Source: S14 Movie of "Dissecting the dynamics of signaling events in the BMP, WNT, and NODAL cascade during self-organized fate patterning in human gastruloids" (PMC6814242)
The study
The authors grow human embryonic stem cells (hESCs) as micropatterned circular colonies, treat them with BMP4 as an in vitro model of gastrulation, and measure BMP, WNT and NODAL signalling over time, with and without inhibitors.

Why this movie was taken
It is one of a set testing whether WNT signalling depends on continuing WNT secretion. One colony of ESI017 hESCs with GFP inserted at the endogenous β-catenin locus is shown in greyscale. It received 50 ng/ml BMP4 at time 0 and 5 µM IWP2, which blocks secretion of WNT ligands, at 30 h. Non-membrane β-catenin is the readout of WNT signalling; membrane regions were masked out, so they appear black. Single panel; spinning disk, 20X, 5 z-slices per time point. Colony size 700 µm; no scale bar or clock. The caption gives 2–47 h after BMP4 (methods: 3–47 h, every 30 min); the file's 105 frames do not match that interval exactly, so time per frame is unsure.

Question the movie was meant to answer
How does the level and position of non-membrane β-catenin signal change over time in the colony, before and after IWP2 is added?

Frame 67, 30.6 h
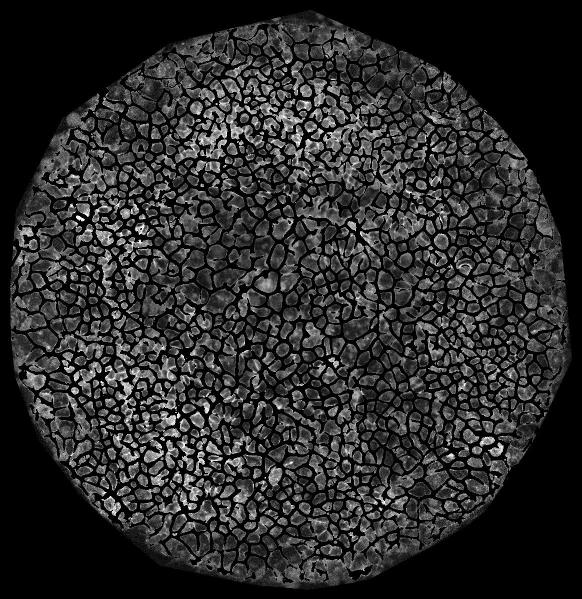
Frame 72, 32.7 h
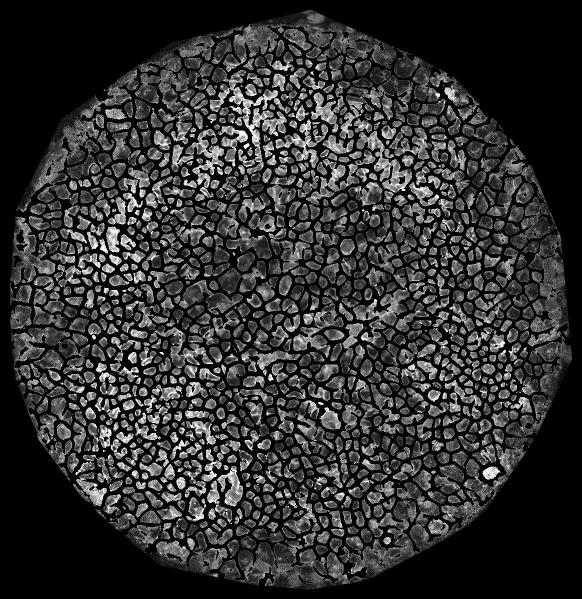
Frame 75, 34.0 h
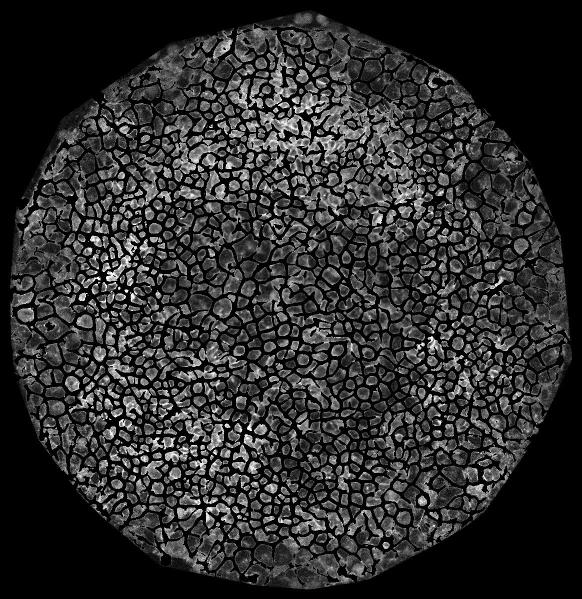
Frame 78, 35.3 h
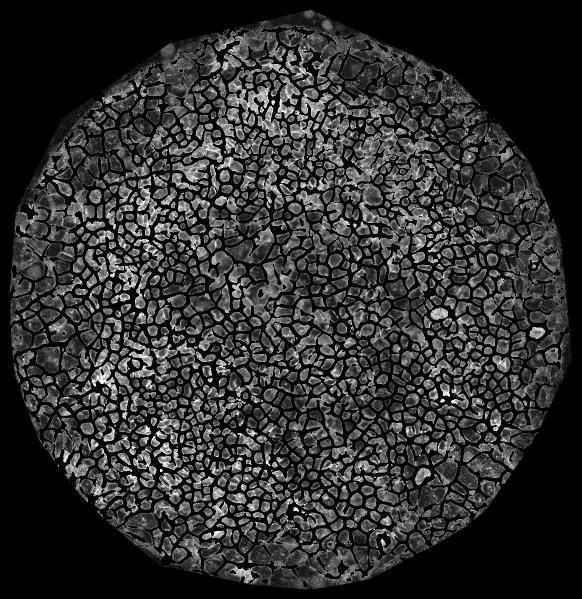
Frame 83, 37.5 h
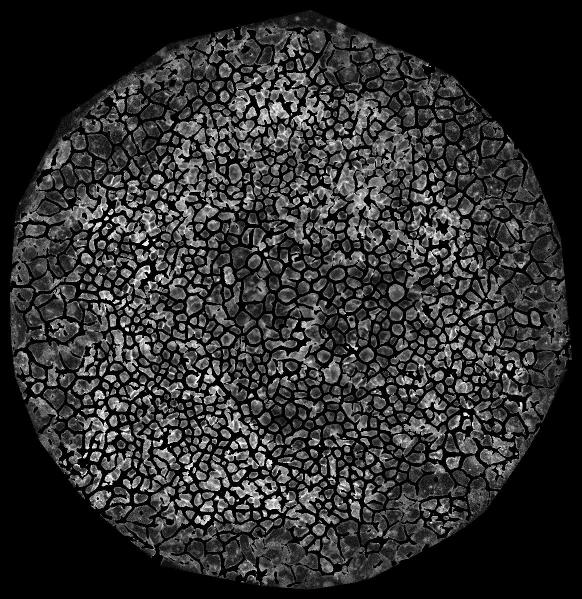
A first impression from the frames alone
Front of non-membrane β-catenin reaches the centre after the secretion block. Frames: cells that are dim when IWP2 is added (30.6 h arc) later reach band-like levels, ring by ring (35.3, 40.1, 44.4 h), until the interior is an even disc by 47 h. My notes put the inner edge at a near-constant 13 µm/h, with a similar sweep in the untreated sister colony. Knowledge: IWP2 stops new WNT leaving cells but does not remove ligand already outside. Inference: decay of a pool stabilised earlier cannot explain new switching-on. A relay not needing new WNT, a program timed by cell position, or residual ligand could. A timed program would need no message passing at all: each radius could switch on after a delay set by its early BMP or NODAL exposure.

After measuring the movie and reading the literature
WNT read-out reaches colony centre despite secretion block
In the one colony filmed here, after cells are stopped from releasing new WNT, the WNT read-out (β-catenin away from the membrane) still rises from a ring inward until it fills the centre, which is real but is already plotted and discussed by the paper's own authors.

Not tested: nuclear β-catenin, WNT ligand, or whether IWP2 worked in this colony, so the mechanism is inference.

The centre does switch on after the secretion block. In S14 (1 of 1 colony, 8 of 8 sectors) central non-membrane β-catenin rises from 73 to 104 grey levels between 30 h and the end, while the ring stays flat near 98. Deeper rings reach half their rise later, from 28.5 h at 150 µm to 42 h at 317 µm, about 12 µm/h. The rise survives removal of thin membrane lines. The constant speed is less safe: the 25th percentile gives about 19 µm/h, and late masking breaks up.

The clock in the first reading is probably off. S13, S14 and S15 jump together at frames 42/43 and 71/72, which fits IWP2 being added near frame 71, not 67. A second timing test failed. Most of the sweep still follows the block.

The centre also rises in 3 of 3 other movies without BMP block, weakly with IWP2 at 15 h (81 to 91). It does not in 2 of 2 with BMP blocked, at 0 h or 23 h, although in the latter bins at 180-260 µm still rise by about 8-11 levels. Ring-by-ring order is clear only in S14. The untreated sister S15 does not resolve it, so 'a similar sweep' rests on the paper's averages. The delay slope is not a specific test, since it is also positive in S9.

That an earlier stabilised pool cannot explain new rises is sound. A relay needing new WNT is unlikely unless the block leaks. A timer set wholly before 23 h is disfavoured by one colony; a timer or competence needing continuing BMP, and ligand released earlier, remain open. Plain diffusion is only weakly disfavoured.

The paper reports this already. Fig 5F-I shows the centre meeting the ring and the same front rate with and without IWP2; the text concludes that movement does not need new secretion and the Discussion weighs relay, residual ligand, active transport and competence.

One tension was not found discussed: IWP2 up to 20 h abolishes inward NODAL, yet IWP2 at 15 h leaves the β-catenin front moving, while the authors say that front needs NODAL. Basal receptor activity could be the permissive signal; this is untested. The test is SMAD2 and β-catenin in the same IWP2-at-15 h colonies, with SB added later and AXIN2 to prove the block. The finding is real but not new.

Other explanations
Relay needing new WNT secretion: 5%; it should stop with IWP2, and the rise continues in 2 of 2 IWP2 movies, unless the block is leaky.
Incomplete IWP2 block: 12%; not tested in these colonies. Peak levels fall, and IWP2 at 10 or 20 h abolishes inward NODAL (Fig 6B), so the drug acts.
Position timer set wholly before 23 h: 7%; LDN at 23 h leaves the innermost bins flat, but in one colony, and bins at 180-260 µm still rise a little. A timer needing continuing BMP is counted under competence.
Carried by the travelling NODAL wave: 8%; possible with IWP2 at 30 h, where NODAL still reaches the centre, but IWP2 up to 20 h abolishes inward NODAL while IWP2 at 15 h still lets β-catenin fill in (Fig 5H, I; S13, weak).
Release of membrane β-catenin, EMT, or broken masking: 10%; masked fraction falls and masking breaks up late, but the rise starts earlier and survives filters. The authors argue against an E-cadherin mechanism.
Cells moving inward: under 2%; paper's text for Fig 4, displacement about two cell diameters; not measured here.

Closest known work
Nearest: PMC6814242 (the source, opened): same experiment, result and inference about secretion, with more colonies; nothing of the main observation is left as new. PMC8789905 (opened passages): Nodal spreads by a transcriptional relay, even without upstream WNT; a different ligand, so only a lead for a permissive signal. PMC12713756 (preprint, opened passages): IWP2 plus light-driven LRP6 shows BMP priming and a WNT competence window; it concerns fate, not an endogenous β-catenin front after a late block. PMC6451321 (Martyn 2019) could not be opened, so not compared. The WNT-treated micropattern work cited as ref 61 is known only through a check: competence and EMT wave under exogenous WNT, not blocked by secretion inhibition. What is left: an untested positional timer, and the NODAL mismatch below.

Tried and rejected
Unmasked membranes as the whole cause (the rise survives the opening filter and 25th percentile); saturation; a jump peculiar to drug addition (the steps at frames 42/43 and 71/72 are also in untreated S15); a clean matching front in the untreated sister S15 (centre rises, radial order not resolved); the delay slope as a specific test of a front (it also comes out positive in S9). A local-shift timing test failed on a software error. Four other searches gave no closer title.

